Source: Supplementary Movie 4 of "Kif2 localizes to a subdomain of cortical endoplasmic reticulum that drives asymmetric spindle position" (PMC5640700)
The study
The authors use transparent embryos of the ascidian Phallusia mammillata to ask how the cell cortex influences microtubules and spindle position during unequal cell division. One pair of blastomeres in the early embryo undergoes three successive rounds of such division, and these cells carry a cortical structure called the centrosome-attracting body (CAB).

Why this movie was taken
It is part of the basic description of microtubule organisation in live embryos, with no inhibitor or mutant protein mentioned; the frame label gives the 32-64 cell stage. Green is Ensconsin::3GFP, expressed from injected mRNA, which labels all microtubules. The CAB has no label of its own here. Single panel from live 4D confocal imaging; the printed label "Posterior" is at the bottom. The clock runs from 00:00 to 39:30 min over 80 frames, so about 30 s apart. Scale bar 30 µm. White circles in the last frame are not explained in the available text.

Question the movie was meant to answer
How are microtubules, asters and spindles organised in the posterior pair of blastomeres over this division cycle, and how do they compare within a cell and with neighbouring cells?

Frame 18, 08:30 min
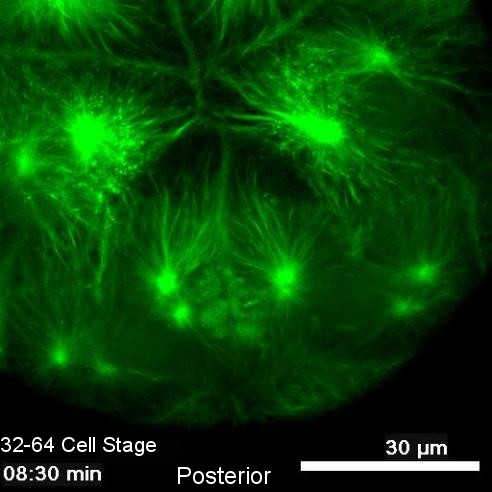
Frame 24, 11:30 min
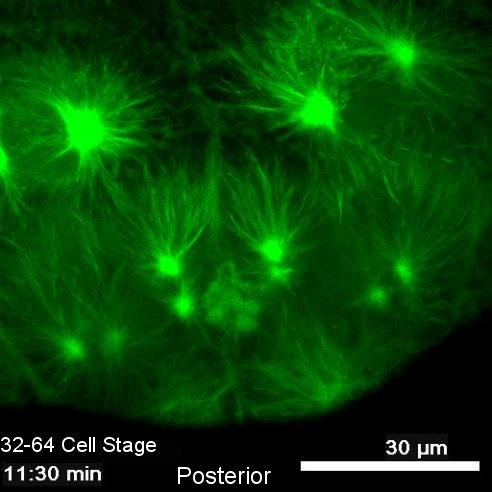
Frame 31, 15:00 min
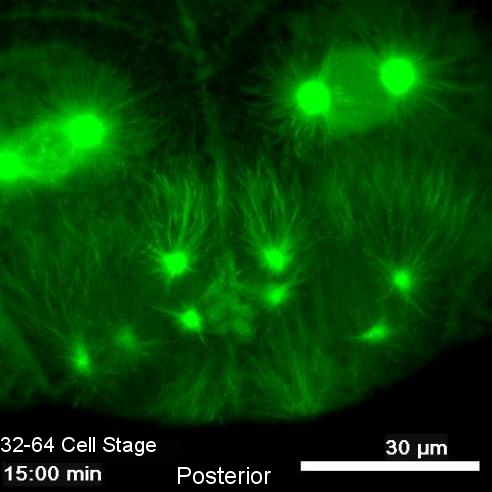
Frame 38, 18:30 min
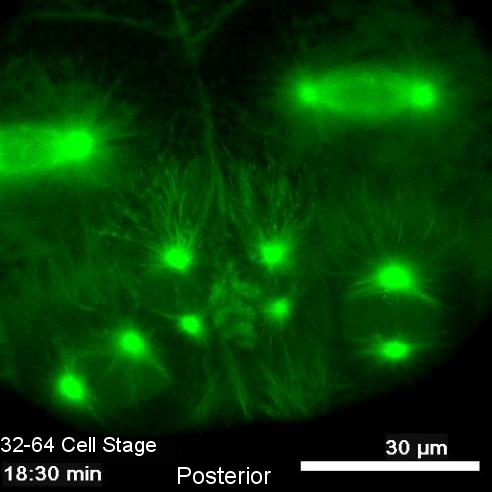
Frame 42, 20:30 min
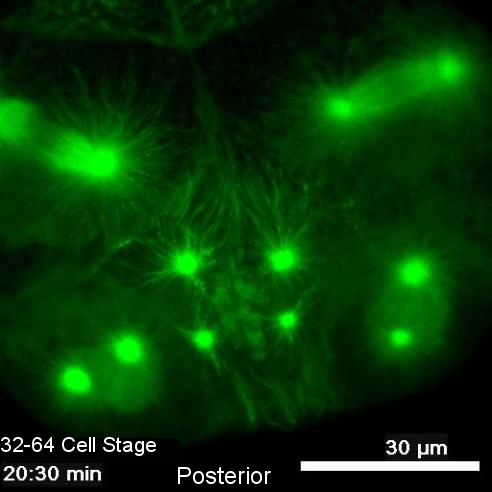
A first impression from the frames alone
The centrosome nearest the patch changes: the posterior one starts beside it, but the anterior one ends against it. Seen: when the foci first split (07:00-09:00), the posterior centrosome lies along the patch edge. By 23:30 the visible patch extends between both centrosomes, and by 25:30-28:30 it lies level with the anterior one, which closes onto it. Inference: the pole that reaches the CAB may not be chosen by early proximity. Either the CAB domain moves or extends anteriorly, or the aster with more microtubules is the one captured. A focal shift to another part of the patch is a real alternative. This differs from the size reversal because it concerns which pole is selected.

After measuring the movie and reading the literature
Nearest spindle pole to the patch changes
In one imaged sea squirt embryo, the rear centrosome of each of two germline precursor cells looks closer to the cell's attracting patch at first, but a few minutes before mitosis the front centrosome swings in and becomes the one captured; true depth was not recorded.

First, what is missing: the claim needs three-dimensional distances and a second embryo with a labelled CAB. Neither exists among the files opened. Everything below is a projection of two cells in one embryo.

The two B6.3 cells each carry two centrosomes, one of which must end at the centrosome-attracting body (CAB). The background said the CAB was unlabelled, but the supplement says Kif2::Venus, also green, marks it in this movie. The midline patch is therefore CAB.

In 2 of 2 cells the posterior centrosome is closer to the patch centroid through frames 20-46 and the anterior one from frame 50. The sign is the same for three patch windows. The early margin is up to 4.7 µm on the left but at most 2.7 µm on the right, and both cells are near a tie for some 4 min before the change. By frame 56 the anterior centrosome leads by 4-8 µm. Nuclei fill at about 28:30-29:00, so the reversal comes before apparent envelope breakdown.

Is it focus? Partly. The visible patch gains an anterior portion at the same time, and its centroid moves forward. A hidden part of the CAB could have been near the anterior centrosome all along. But the anterior pair also closes from 16 to 10 µm between 25:30 and 27:30 while the posterior pair spreads, which a focus change would not produce. So the late swing is seen; the early three-dimensional order is not established. An exchange of medial rank is seen only in the left cell, and a midline fit meant to test it failed.

Other movies do not replicate it. Movie 3 shows a late medial swing of the anterior focus in one B5.2 cell, but that focus was also the more medial one much earlier, and its CAB is unlabelled. In Movie 2, 2 of 2 B4.1 cells show no exchange. In Movie 7 the posterior pole is nearest the labelled CAB in mitosis.

The likeliest account is a swing of nucleus and centrosomes that begins the CAB-dependent spindle rotation already known in these cells, as PMC5319837 states citing Prodon et al. 2010, which I could not read. What pulls, and whether aster size or centrosome age decides the pole, is untested.

The source paper reports the endpoint, the upper pole approaching the CAB. Figures 1, 2, 4, 5 and 6 and the supplementary legends do not show the reversal; the Fig. 2b still has the lower focus nearer in one of two cells. I rate it a small added detail of a known rotation. Tracking in the original stacks would settle it.

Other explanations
A. Early proximity is apparent: an out-of-plane anterior part of the CAB was always as near the anterior centrosome. For: the visible patch gains an anterior part around frames 48-52, exactly when the sign changes; the CAB curves away from the plane and embryos move. Against: does not explain the medial closure of the anterior foci. About 30%; cannot be excluded without the stacks.
B. The CAB moves or extends anteriorly. For: patch texture travels about 24 px anteriorly, frames 49-56. Against: posterior foci move 20-25 px the same way in those frames, so much is common motion. About 10% as main cause.
C. The aster with more microtubules wins. The anterior aster is larger through interphase. Correlation in 2 cells; cause untested.
D. Centrosome age. No marker; untested.
E. Identity error. Foci stay separate in the frames viewed from 24 to 57. Very unlikely.

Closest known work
PMC5640700 (opened; source): same movie; states that the upper pole approaches the CAB. Left as new: the posterior centrosome appears nearer first, with the order reversing at about 24 min.
PMC5319837 (opened, passages; nearest other paper): states, citing Prodon et al. 2010, that spindle rotation accompanies unequal cleavage in B5.2 and B6.3 and is CAB-dependent. Same cells and class of event; the passages read do not give which centrosome starts nearer.
PMC8691831 (opened, passages): CAB attracts one pole; focuses on the 4-8 cell division; no exchange in the passages read.
Prodon et al. 2010 was not found in the searchable collection and was not read; it may already show this.

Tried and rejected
First segmentation: edge distances before frame 52 rejected, box clipped the patch. Second: frames 42-50 fragmented, right posterior at 52-56 merged with the patch. Centroid test of a check: box changed at frame 50, replaced by a check. Midline from membrane: failed, residuals up to 39 px, not used. My earlier reading that both cells exchange medial rank: withdrawn, seen only on the left. Movie 3 as a clean repeat: withdrawn. Right B5.2 cell: foci merge at frames 60-74. Searches found no report of an exchange.

